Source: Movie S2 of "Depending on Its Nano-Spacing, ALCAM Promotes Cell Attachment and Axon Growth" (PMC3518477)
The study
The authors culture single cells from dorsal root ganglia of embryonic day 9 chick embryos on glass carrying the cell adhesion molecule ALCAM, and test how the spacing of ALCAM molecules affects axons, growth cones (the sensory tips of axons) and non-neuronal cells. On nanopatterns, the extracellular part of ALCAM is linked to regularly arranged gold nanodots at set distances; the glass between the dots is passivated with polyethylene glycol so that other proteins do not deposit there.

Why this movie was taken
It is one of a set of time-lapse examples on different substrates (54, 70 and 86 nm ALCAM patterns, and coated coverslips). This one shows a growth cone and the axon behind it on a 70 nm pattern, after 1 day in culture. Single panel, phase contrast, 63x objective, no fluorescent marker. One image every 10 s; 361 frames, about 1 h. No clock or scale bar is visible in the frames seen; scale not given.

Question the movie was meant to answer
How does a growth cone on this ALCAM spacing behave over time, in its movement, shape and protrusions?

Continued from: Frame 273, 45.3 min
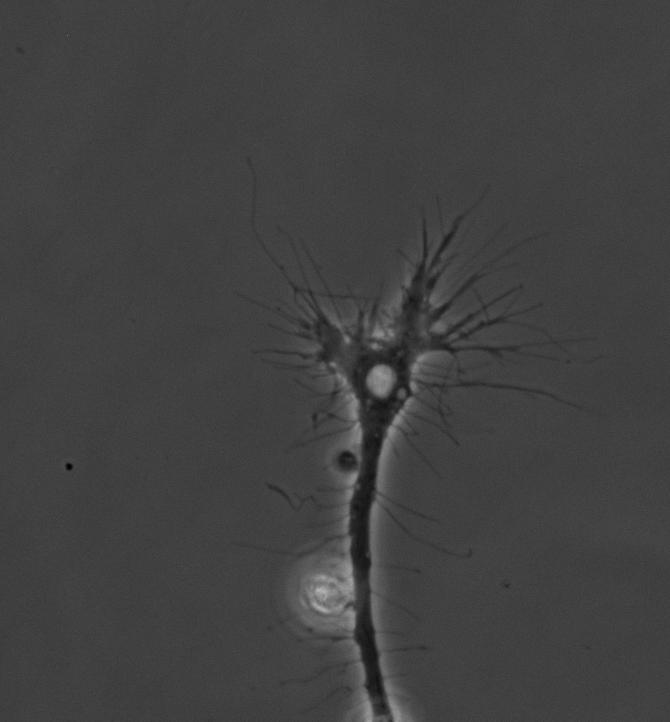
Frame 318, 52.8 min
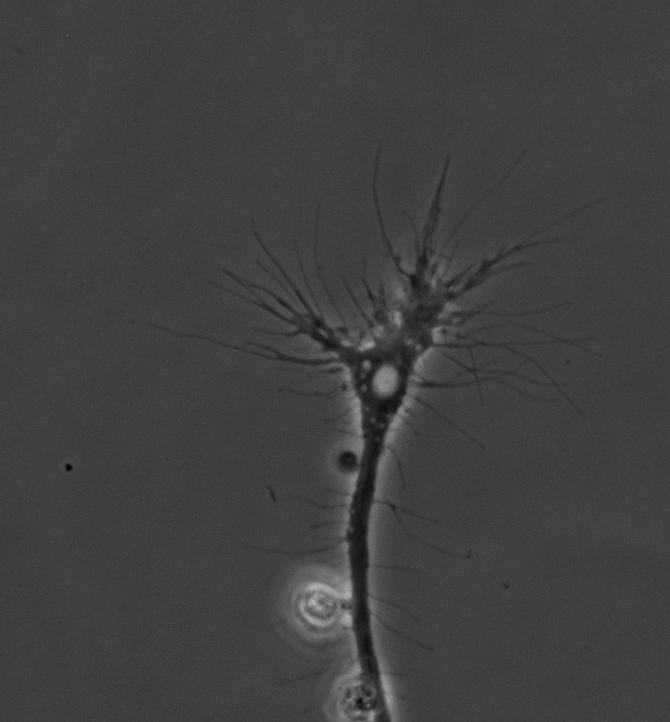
The growth cone stays stalled, with its large vacuole-like body almost fixed, while both arms spread and reposition. By 49 to 50 min they form a wide Y with a cleft between them. The arm on the hooked-filopodium side then knots and sends new filopodia straight forward, past its earlier reach. The opposite arm loses its longest forward filopodium by about 47.8 min and rebuilds sideways, extending a far-reaching lateral one. Folds and short protrusions partly refill the cleft. Actin assembly is thus changing direction without enough coupled traction to pull the core forward.

Small phase-bright bodies persist in the neck and beside the large one, consistent with continued trafficking. The large one loses about a fifth of its area, which fits fluid loss or membrane recycling better than fusion.

On the shaft, the bulb loses its visible link to the axon from about 46.3 to 47.3 min and regains it by 47.7 min. The filopodium is then mostly straight until 50.3 min and kinks again, and by 52.8 min the bulb again sits apparently detached. Rejoining after the first gap suggests a slack link that buckles out of focus, though regrowth to a stuck fragment is possible. The hook still holds. The sphere now shows a short stalk toward the axon, strengthening the tether idea.

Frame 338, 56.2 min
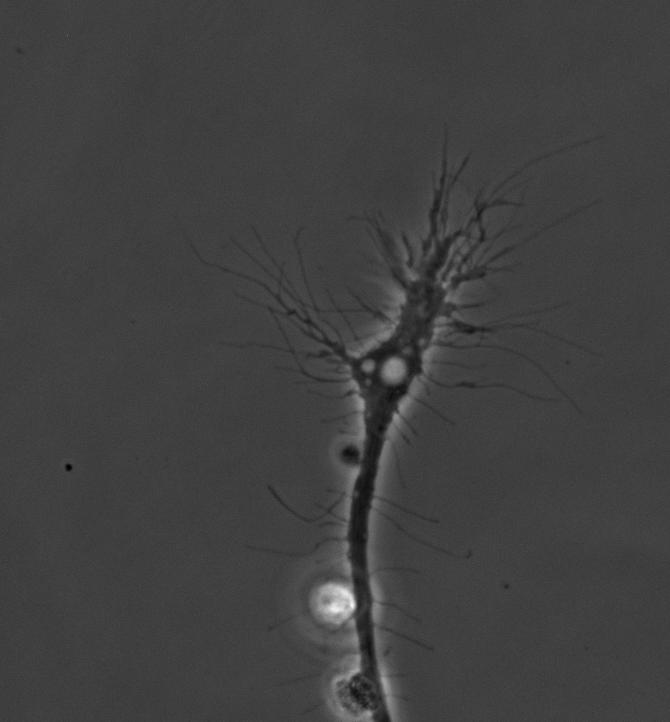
The growth cone now commits most of its cytoplasm to one arm, its strongest step toward consolidation since the stall began. The arm on the hooked-filopodium side fills into a thick, smooth-edged process almost in line with the axon, while the folds at its base clear. Its branched filopodia reach past the old front. Microtubules may be entering behind this actin, which phase contrast cannot show. The opposite arm narrows to a thin stem bearing splayed filopodia, so support is no longer evenly shared. After about 54.5 min the large vacuole-like body moves forward and toward this arm by roughly half its width, rounding up and shrinking a little; its smaller neighbour enlarges, with no fusion visible. The step near 39 min was kept but led no farther, so renewed advance remains provisional.

On the shaft, the apparently detached bulb is linked to the axon again by about 54.3 min, parts from it briefly near 54.8 and 55.4 min, and by 56.2 min is joined through a slack filopodium. Gaps this short favour a thin link passing out of focus over a fragment recaptured each time. The hook still holds. The sphere's stalk persists until it settles against the shaft, supporting a tether.

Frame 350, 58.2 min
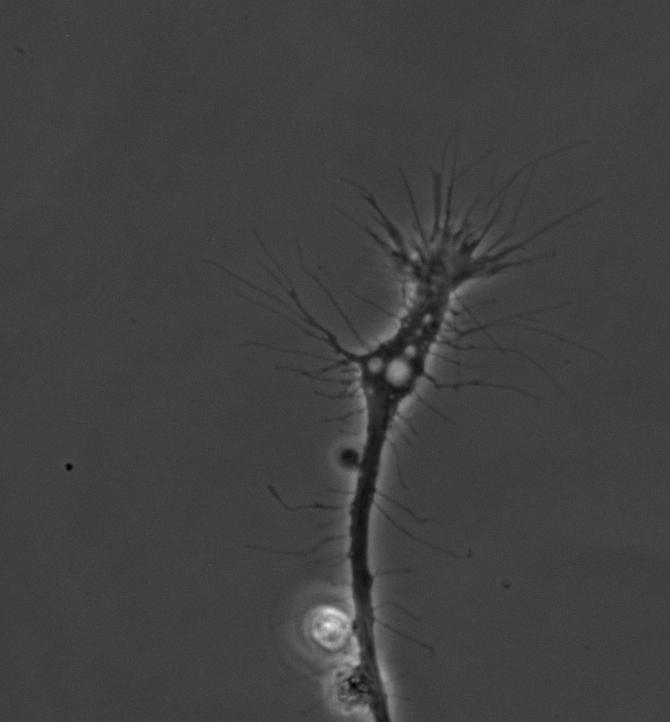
The growth cone is turning its favoured arm into a new, more distal growth cone, while the old core stays almost fixed. The stout forward process bunches into a knot by about 57.2 min and shortens. By 57.8 to 58.2 min the tip has spread into a compact palm of radiating filopodia on a narrower stem, without reaching past its earlier limit. Small phase-bright bodies now line that stem ahead of the large one, which keeps shrinking; they are probably vesicles carried in along microtubules. The opposite arm keeps only a thin, bent stem with fewer filopodia. Together these support consolidation of one arm, but with no forward gain at the front.

On the shaft, the bulb-tipped filopodium pulls straighter, then loses its visible link to the axon from about 57.2 to 57.8 min, leaving a dark rod that shortens in place. By 58.0 min a kinked filopodium joins it again. Another such cycle fits a link too thin or out of focus to see, though repeated recapture of a stuck fragment remains possible. The hook still holds, and the tethered sphere slips rearward.

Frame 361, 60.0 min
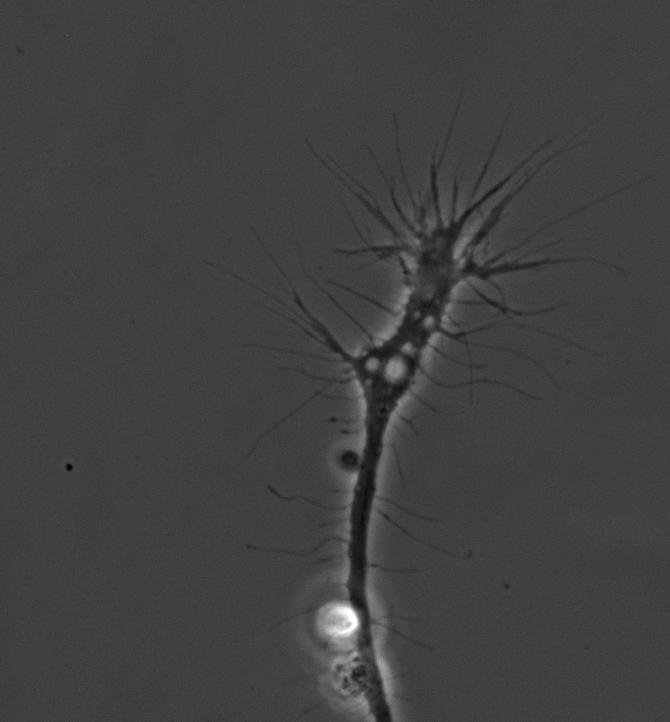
The new distal growth cone now gains ground at the front, although the old core does not follow. Its palm edges forward on the stem, and its radiating filopodia lengthen ahead and to the side until several pass the reach of 58.2 min. Actin assembly at the filopodial tips is probably outpacing retrograde flow for now. The large vacuole-like body stays almost in place but shrinks further, and the small bodies in the stem do not move clearly forward, so consolidation still lags behind protrusion. The opposite arm keeps its thin, splayed form.

Protrusion also persists behind the tip: a long filopodium slants rearward from the neck by 59.7 min, and another crosses the neighbouring filopodia on the opposite flank.

On the shaft, the bulb-tipped filopodium appears cut off at 58.5 min but is linked again at 58.8 min. Such quick rejoining again favours a surviving link, perhaps lifted out of focus, over repeated recapture. The hook still holds. The tethered sphere again settles against the shaft.

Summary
The sensory growth cone extends actin filopodia and thin veils while probably pulling them back by actomyosin flow. Adhesions, presumably ALCAM-ALCAM, may turn some of that pull into traction. In the first 6 min former protrusions filled with cytoplasm and the neck became smooth shaft; the core then kept advancing more slowly until about 19 min, as the front spread into a palm. It largely stalled until about 54 min, apart from a small backward slip and a step forward near 39 min of about half the length of its large vacuole-like body, which it kept. From 23.5 to 60.0 min that body moved in all only about one and a half of its own widths, partly sideways toward the winning arm. Protrusion remained vigorous, with arms thickening, collapsing and trading dominance every few minutes, so filopodial assembly far outran consolidation. By 56.2 min one arm had filled with cytoplasm, and by 58.2 min it had formed a new distal growth cone. At 60.0 min its filopodia reached well beyond the earlier front, while the opposite arm was a thin remnant. Some shaft filopodia persisted throughout, others were withdrawn.

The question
The movie answers partly. It clearly describes this growth cone: movement was intermittent, with early advance (0.0 to about 19 min), a long stall broken by one small step (about 19 to 54 min) and late extension through one arm (56.2 to 60.0 min). Shape was unstable, passing through palm, cleft, Y and single-arm forms (13.5, 19.3, 36.3 and 56.2 min). Protrusions were mainly long, branched filopodia with little web and no lasting broad lamellipodium. Thus a 70 nm pattern can support attachment and intermittent advance. In the companion movies, the growth cones on 54 and 86 nm patterns advanced by more than two of their own lengths in the hour, also with filopodia and side branches, while the one on PLL/ALCAM coating repeatedly spread broad veils. The stall here is therefore not a simple step in a spacing series. With one cell per substrate, whether spacing causes the stalling or the filopodial shape cannot be judged, and without a scale there is no speed in micrometres.

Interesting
First, the growth cone advanced after one arm outcompeted the other, forming a new cone ahead of the old core. Microtubule capture may select the winner. The sequence is clear; the mechanism is a guess. Imaging microtubule tips with EB3, with and without low-dose nocodazole, would test it.

Second, the hooked shaft filopodium kept its tip at one spot from 0.0 to 60.0 min, and a bulb on the opposite flank stayed put from about 8 min although its visible link to the axon vanished and returned several times after 46 min. They may be durable anchors or stuck membrane. The persistence is fairly certain, its molecular basis unknown. TIRF of tagged ALCAM, blocking antibody and a check for passivation defects would help.

Third, a large vacuole-like body enlarged until about 24 min, stayed in the core while smaller bodies travelled, then lost about half its area between 45.3 and 60.0 min as smaller bodies appeared in the new stem. It may store membrane retrieved from collapsing protrusions and return it during extension, or reflect stress. Similar bodies sit in companion growth cones, so they are not peculiar to 70 nm; in other spinal growth cones, central vacuoles that take up membrane dye are mostly stationary, though smaller than about 1.3 micrometres (PMC3337222). Its identity is uncertain. Fluorescent dextran uptake, lysosomal markers and macropinocytosis inhibition would distinguish these.

